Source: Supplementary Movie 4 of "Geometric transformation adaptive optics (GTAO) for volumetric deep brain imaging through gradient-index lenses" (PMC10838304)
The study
The authors build a two-photon microscope that images mouse brain through an implanted gradient-index (GRIN) lens, 0.5 mm wide and 1.5 pitch long. Scanning the laser through a second GRIN lens is meant to cancel the astigmatism of the implanted one. They test it on beads, brain slices and living mice.

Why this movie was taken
It is the in vivo volumetric calcium recording with GTAO on. A head-fixed mouse expresses GCaMP6s from AAV-Syn (green, brighter when calcium rises). The eight panels are imaging depths from 70 to 210 µm in 20 µm steps, as labelled; the text mentions nine planes over 160 µm. Volume rate 2 Hz, power 24 mW, played at 15X. The methods describe one-minute cycles: 10 s baseline, 20 s of 2 kHz tone with a foot shock in its last 2 s, then 30 s baseline; stimulus times are not marked in the frames seen. The brain region is not stated. Scale bar 50 µm.

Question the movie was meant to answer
What structures and calcium signals can be seen at each depth and across the field, and how do they change over time?

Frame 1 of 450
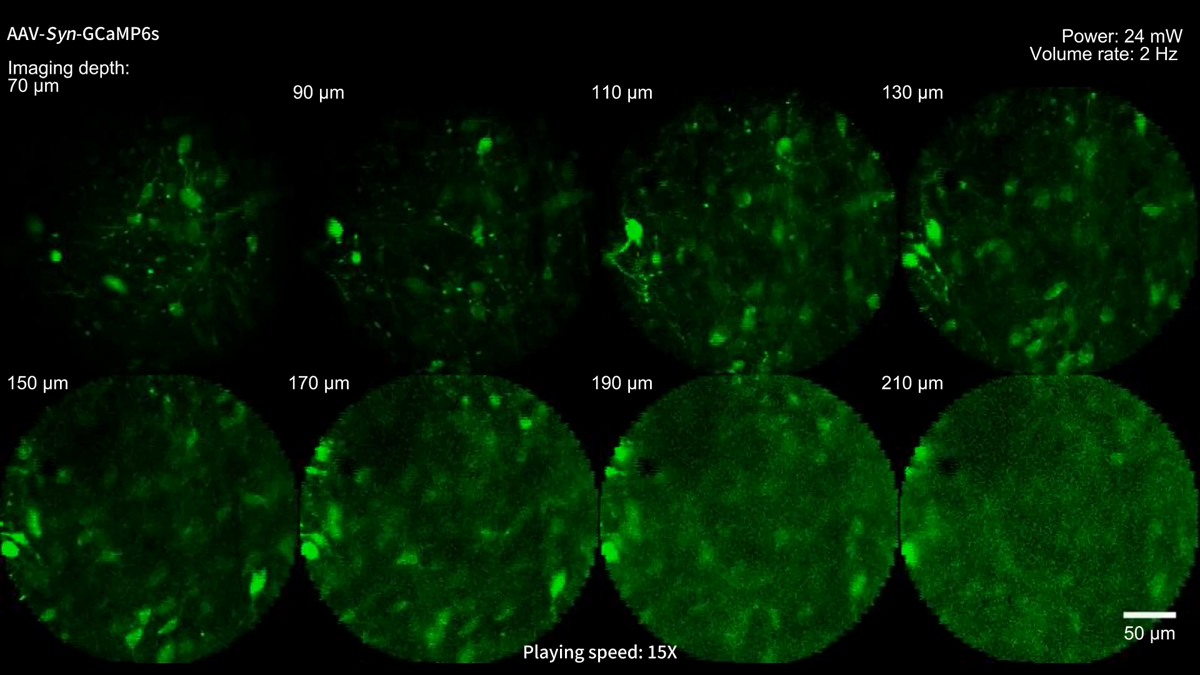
The system is a block of living mouse brain in which neurons make GCaMP6s from the synapsin promoter. When a neuron fires, voltage-gated channels admit calcium, which binds the sensor and raises its fluorescence. GCaMP6s decays over roughly a second or more, so a 2 Hz volume rate can follow bursts but not time single spikes. The experiment asks which neurons change their calcium during a tone and foot shock, and whether they can be resolved through depth and out to the field edge.

At 70–110 µm, scattered somata sit among thin processes and bright puncta, probably dendrites and axonal varicosities cut by the plane. One peripheral neuron at 110 µm is bright enough to show its branching, beaded neurites, and its soma recurs at the same place from 70 to 130 µm. Somata are more numerous at 130–170 µm, many of them dim and many toward the periphery. By 190–210 µm most cells dissolve into diffuse signal, probably neuropil plus out-of-focus light, leaving a few bright edge cells. One of these spans 150–210 µm, more than a typical soma, so axial blur toward the edge likely contributes, as in other GRIN endoscopes (PMC12048154). A dark spot lies at the same place from 110 to 210 µm with the same line-by-line jagged rim as the field edge, so it is more likely an obstruction in the optics than a vessel.

Brightness here mixes resting calcium, activity and expression level, so one frame cannot say which cells are firing.

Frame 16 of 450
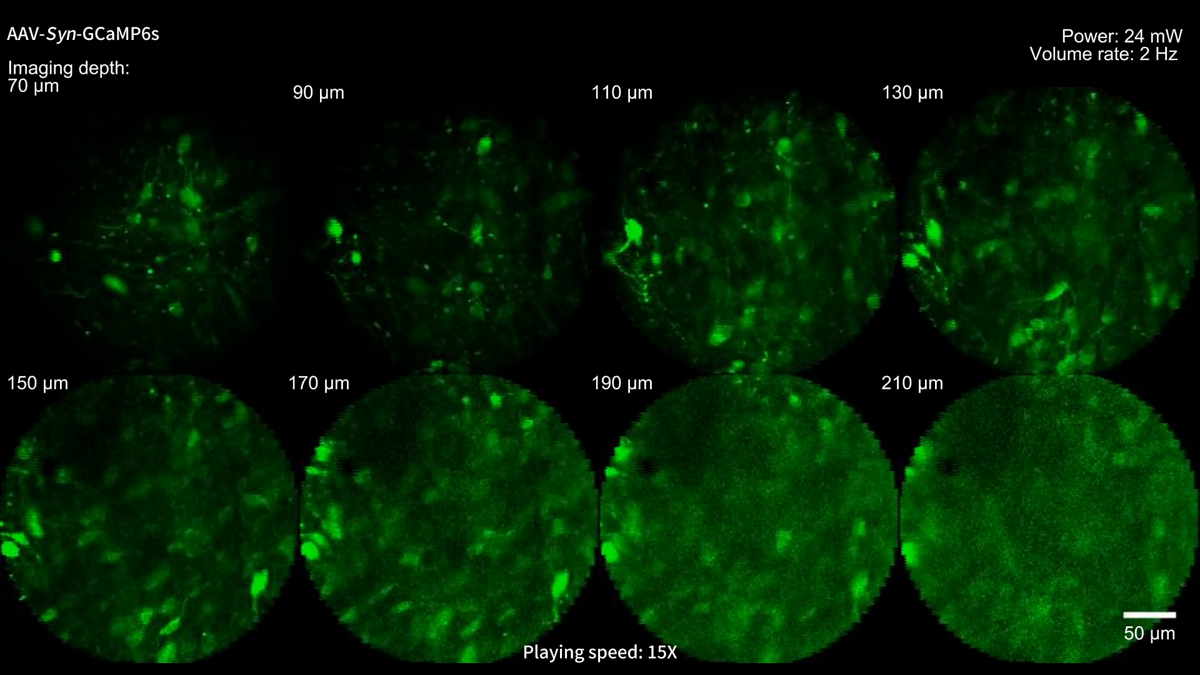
Many neurons raise their calcium together, late in this interval and across several depths. At 130 µm the clustered somata near the field edge vary only slightly at first, then brighten by more than half within one volume, just before the current frame, and a process leaving one of them becomes visible. A soma at the edge of 110 µm jumps one volume earlier. Somata at 150–170 µm brighten too, including an edge cell whose process now stands out, and diffuse signal rises at 190–210 µm. The likely cause is a burst of firing that opens voltage-gated calcium channels, with shared synaptic input recruiting many cells. The deep diffuse rise probably mixes neuropil activity with blurred light from active somata.

The tissue holds its place to within about 1 µm during this jump, so motion does not explain it. One cell also fires on its own earlier: a soma seen at 70 and 90 µm dims over about 4 s and relights within one volume. The bright peripheral neuron at 110 µm changes little, but its soma is largely saturated, so modest calcium changes there would be hidden. If each frame is one volume, about 7.5 s have passed; without stimulus marks, this could be spontaneous or evoked.

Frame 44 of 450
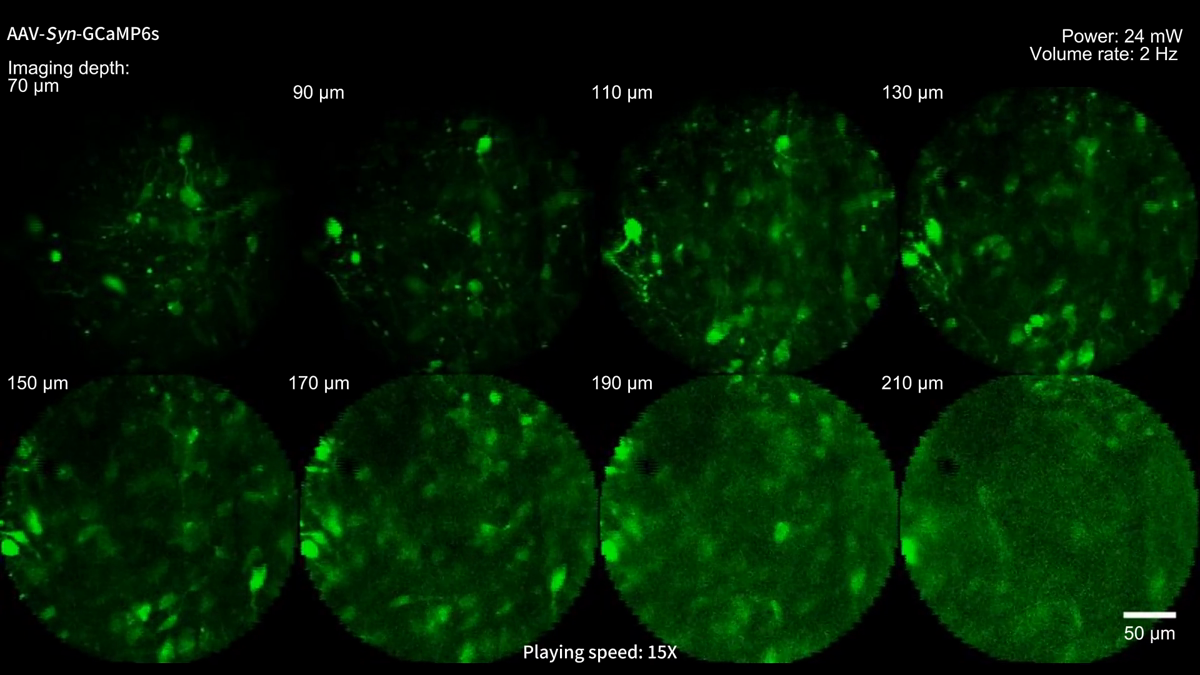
The shared calcium rise fades, and the tissue then begins to slide sideways under the lens. At 130 µm the elongated neuron that stood out at frame 16 loses most of its gain over about 8 s, as GCaMP6s would when firing stops, and its neighbours dim over a similar time. A jerk of about 6 µm in the deeper planes at frames 17–18 lasts only about a second, so the decline itself is mostly a fall in calcium. One soma at 70–90 µm keeps its own schedule, jumping and decaying several times, as separate bursts would produce.

About 2 s before the current frame, structures at 150–190 µm shift together by about 6 µm while those at 70 µm move about 1 µm, then partly return. Tissue near the lens face is probably held by the implant, so the brain shears more with depth when the animal moves. The neurite at 210 µm, faint a few seconds ago, is sharp in the current frame, and somata outline differently at 130 µm; a few micrometres of axial motion may add to this. The dark spot stays put while the tissue around it moves, so it belongs to the optics and cannot report drift.

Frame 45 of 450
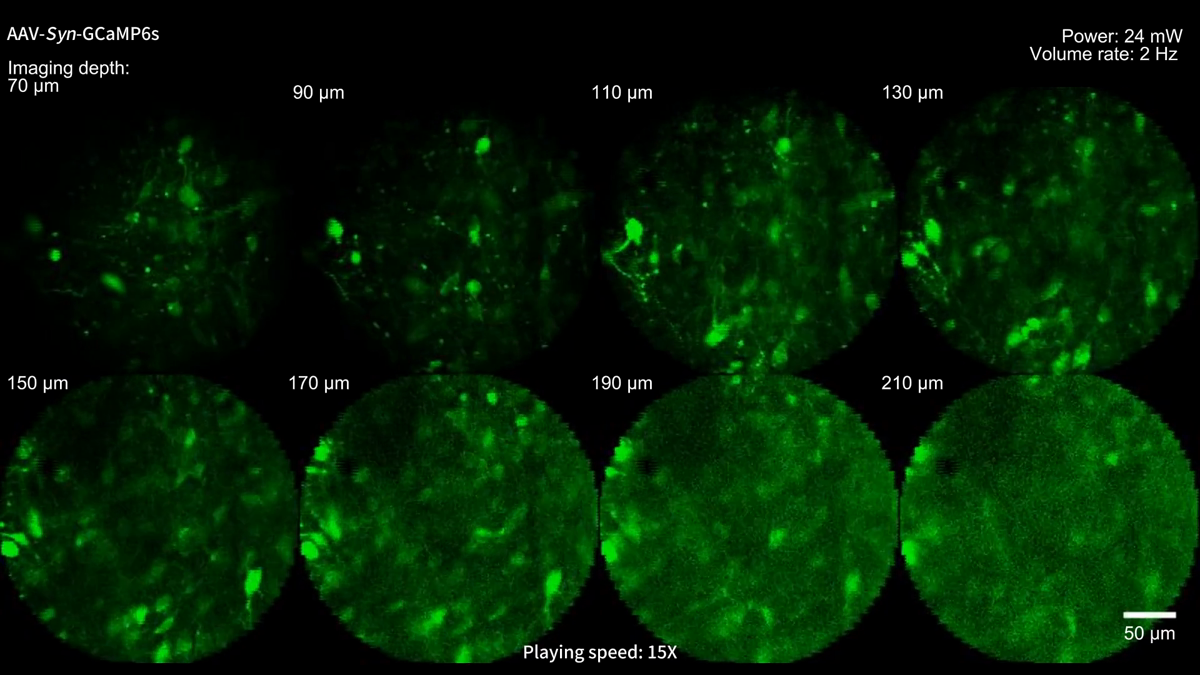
The tissue slides sideways again within one volume, about 0.5 s, while many neurons start a calcium rise. Structures at 150–190 µm move by about 5 µm in a new direction and those at 70 µm by about 1 µm, so the planes now cut a somewhat different set of structures. At 210 µm the neurite is displaced and less sharp against brighter diffuse signal, and cells near the edge change outline. The beaded neurite at 90 µm largely drops out and a soma near the edge at 110 µm gains a visible process.

Firing probably contributes as well, because the clustered somata at 130 µm and the soma at 110 µm brighten strongly even when followed to their new positions, and deep diffuse signal climbs everywhere outside the dark spot. GCaMP6s usually decays too slowly for a neurite to vanish in half a second, so that loss fits displacement better. A body movement accompanied by arousal could produce both the slide and the firing; breathing alone would not easily start this calcium rise.

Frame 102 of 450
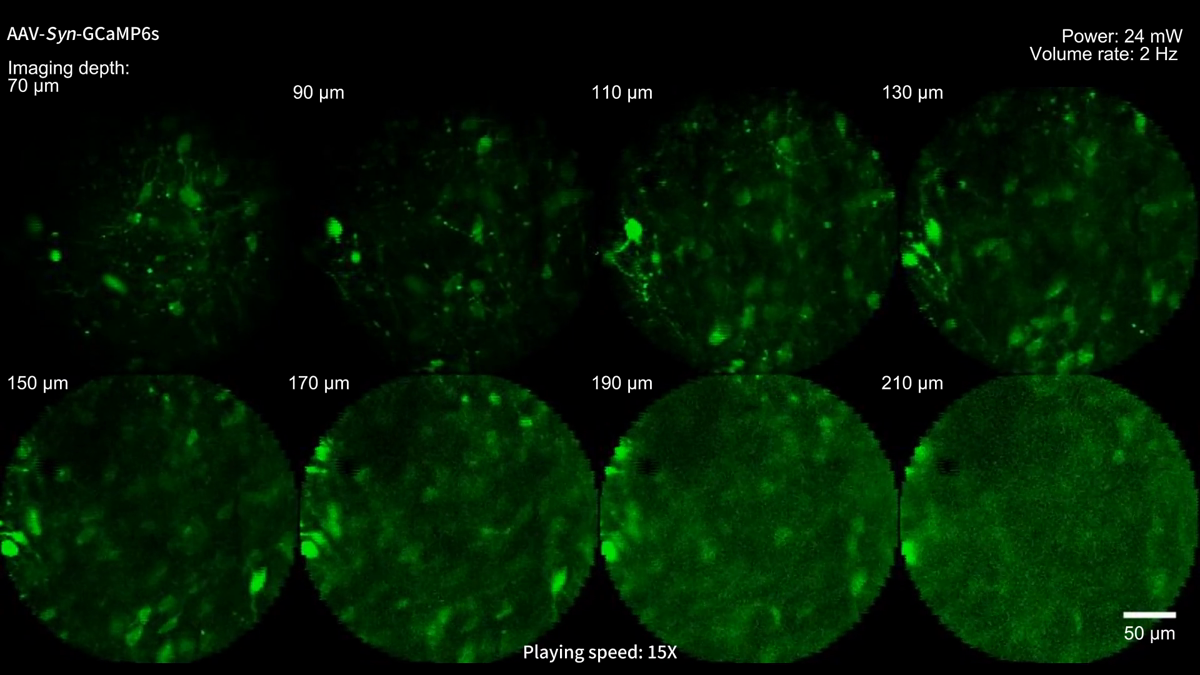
The tissue is first dragged well out of place and then creeps back, while many neurons settle to lower fluorescence over about 28 s. Within 2 s of the last frame, cells at 150–210 µm lie roughly 10–15 µm from their resting position, whereas those at 70 µm have moved only about 1 µm. They stay about 6 µm off for several seconds and return over the next 10 s or so, as an animal moving and then relaxing could produce. A thin neurite crosses the 170 µm plane only around the peak, so a small axial shift probably comes with the slide.

Calcium does not simply switch off. Diffuse signal surges again about 4 s and 11 s in, the clustered somata at 130 µm rebrighten with the later surge and then fade, and by 20–26 s in the field is at its dimmest so far. Pumps and exchangers would clear the calcium, although GCaMP6s alone would decay faster, so firing probably tapers at different times in different cells. The elongated edge cell at 190 µm and the soma at 70–90 µm repeatedly dim and rebrighten, as repeated bursts would produce. Somata at 110 and 130 µm brighten modestly together about 1.5 s before the current frame.

Without stimulus marks, neither the movement nor the decline can be tied to the tone or shock.

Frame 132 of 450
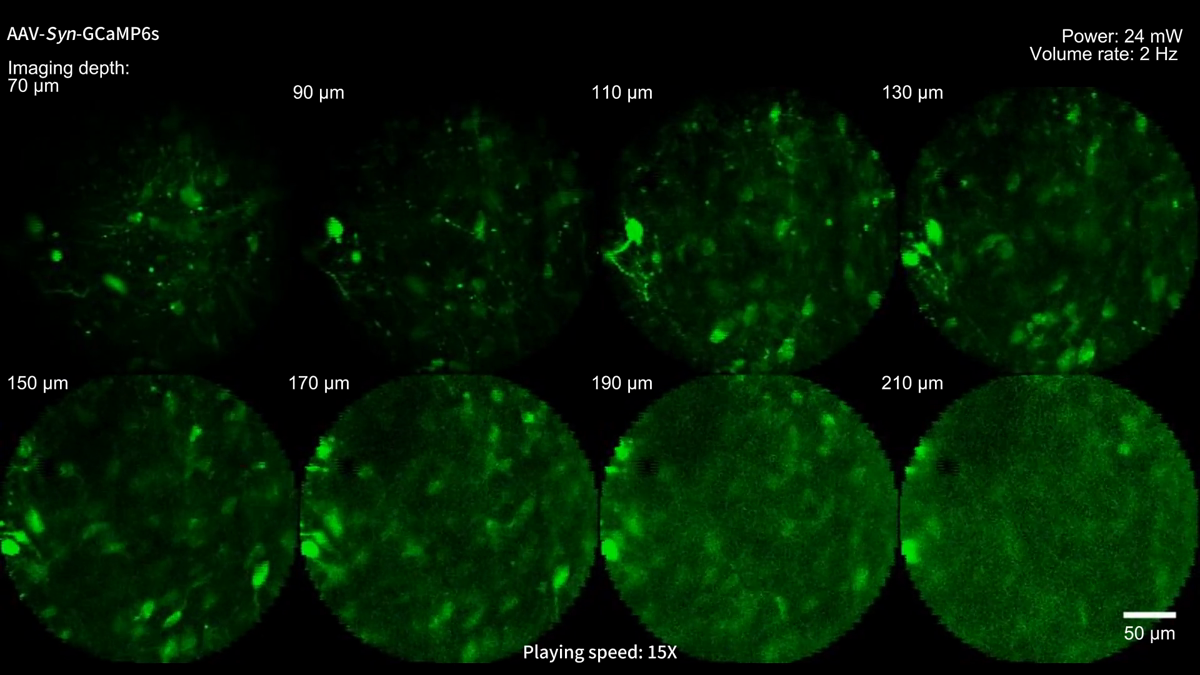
Most neurons hold near their lower calcium level while the tissue makes small sideways movements. About 8 s in, structures in the deeper planes step sideways by about 3–4 µm, and in the last volume they slide by about 7 µm while those at 70 µm barely move. This probably explains why a soma at the edge of 110 µm and one at 190 µm, and a neurite at the periphery of 70 µm, come in and out of view together, although synchronous firing could brighten the somata.

A modest rise in diffuse signal midway, small beside the earlier surges, suggests brief shared firing. The small soma at 210 µm brightens around then and stays somewhat brighter as other cells fluctuate, so continued calcium entry is plausible there.

The soma at 70–90 µm fires clearly early in the interval, jumping within single volumes, and then decays smoothly for about 8 s to its dimmest level. That long undisturbed decay shows calcium being cleared in one cell that has probably stopped firing. Diffuse deep signal ends close to where it began, giving no sign yet of a lasting population-wide response.

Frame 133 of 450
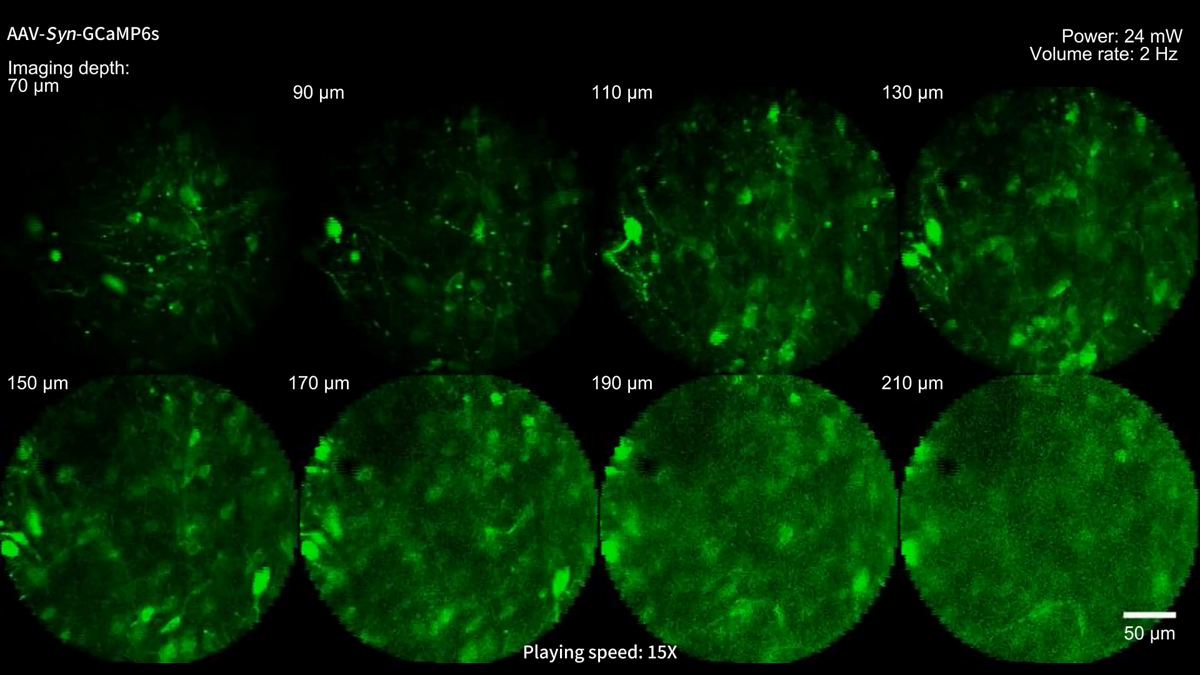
Many neurons fire together within this half second, and calcium rises in their somata and the surrounding neuropil. At 130 µm the clustered somata and a nearby elongated cell brighten by roughly 40–80%. Diffuse signal rises at 150–210 µm, probably from active dendrites and axons plus blurred light from somata. GCaMP6s can rise this fast during a burst. The rise is uneven: the small soma at 210 µm barely changes while the central soma at 190 µm jumps, which argues against a simple gain or laser-power change.

The tissue also springs back toward its resting position in the same half second, by about 6 µm in the deeper planes. That return probably explains part of the new detail: a beaded neurite beside the bright neuron at 110 µm, a short process centrally at 170 µm and a clearer curved structure near the edge at 210 µm, which was already faintly visible. The brightening itself survives when the cells are followed to their new positions, so movement and firing occur together. A startle could produce both, as could the earlier episode at frames 40–48, about 45 s before, but no stimulus is marked.

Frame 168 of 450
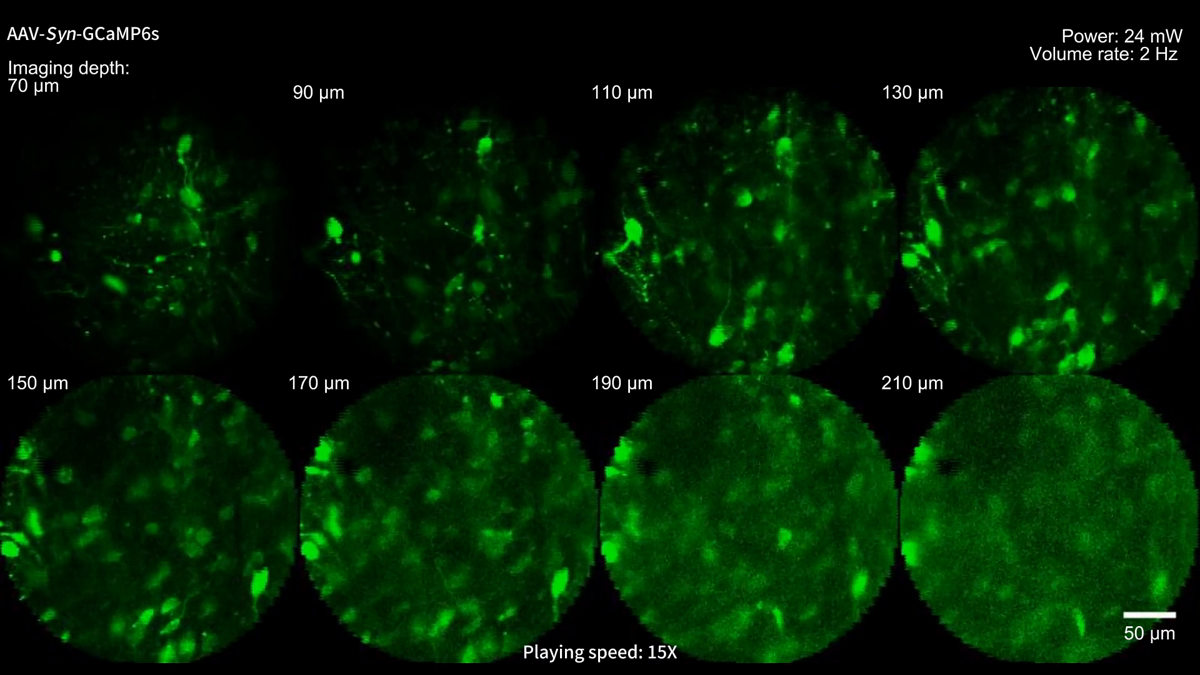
The neurons go through the largest population-wide calcium rise so far while the tissue is pulled far out of place, and both then recover. About 2 s in, cells at 150–190 µm lie roughly 15–20 µm from their resting position, those at 130 µm about 14 µm and those at 70 µm only a few, and most of the slide is over by about 6 s. The bright neuron at the edge of 110 µm hardly moves, less than about 2 µm, so it probably sits in tissue held against the lens. A vigorous body movement could shear the brain beneath the implant this way.

Over about 7 s, somata and neuropil brighten further at every depth: the clustered cells at 130 µm reveal their processes, fine neurites light up at 70 µm and diffuse signal peaks at 190–210 µm. It peaks after the tissue has mostly returned, so firing drives it, probably with calcium entering faster than pumps and exchangers remove it.

The signal then declines over about 9 s, with neuropil and thin processes fading well before many somata. Small neurites probably clear calcium faster, while some somata may keep firing; saturation also hides early loss in the brightest cells. A soma with a process at 70 µm instead becomes prominent late; matching signal at 90–110 µm suggests one cell blurred along depth. A response to tone or shock is possible, but the timing is unmarked.

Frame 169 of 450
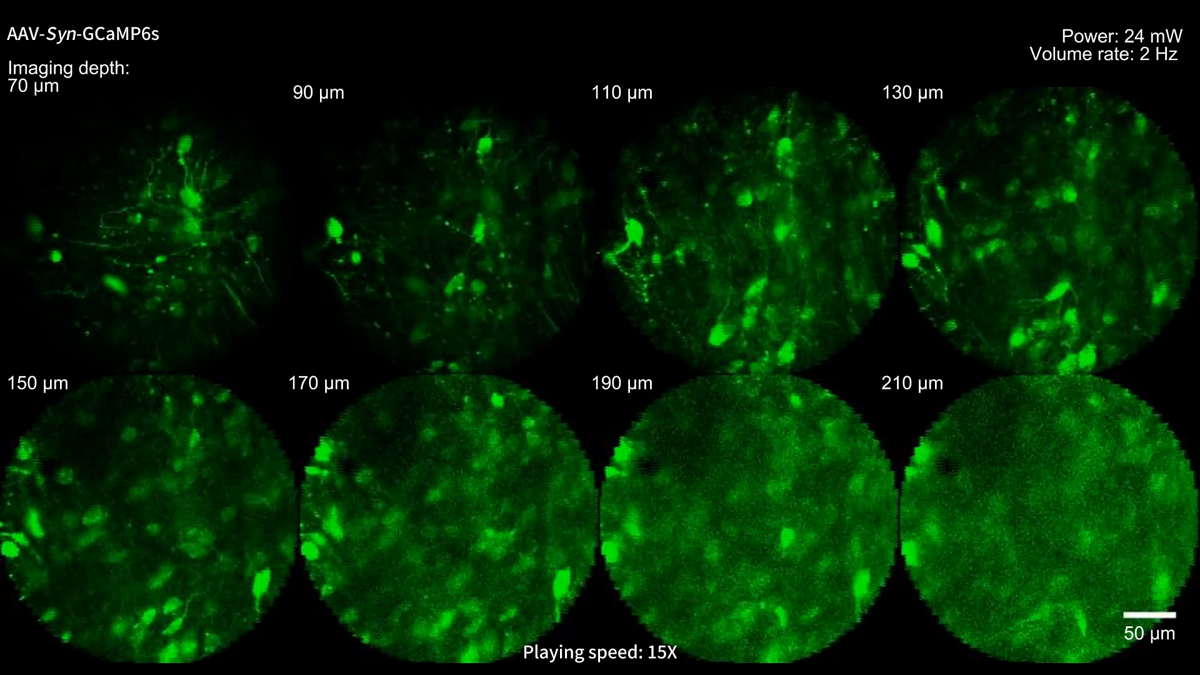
Many neurons fire together again, starting a second calcium rise within this half second. Thin neurites change most: a dense set lights up at 70 µm, fine processes emerge from the elongated cell at 130 µm, and diffuse signal climbs at 150–210 µm. Most bright somata barely change, partly because the display saturates. Thin processes also have much membrane for their volume, so calcium entry would raise their concentration quickly.

The somata, the beaded neurites at 110 µm and the curved structure at 190–210 µm keep their places to within about 1 µm, so firing explains this step and displacement does not. That separates it from the rise at frame 133, which came with a large slide of the tissue. The unequal response of thin processes and somata argues against a simple gain change.

If each frame is one volume, this rise begins 18 s after the one at frame 133, matching the planned delay from tone onset to foot shock. The order fits poorly, though, because a shock should bring the larger movement and here the earlier rise did. This rise could equally be spontaneous.

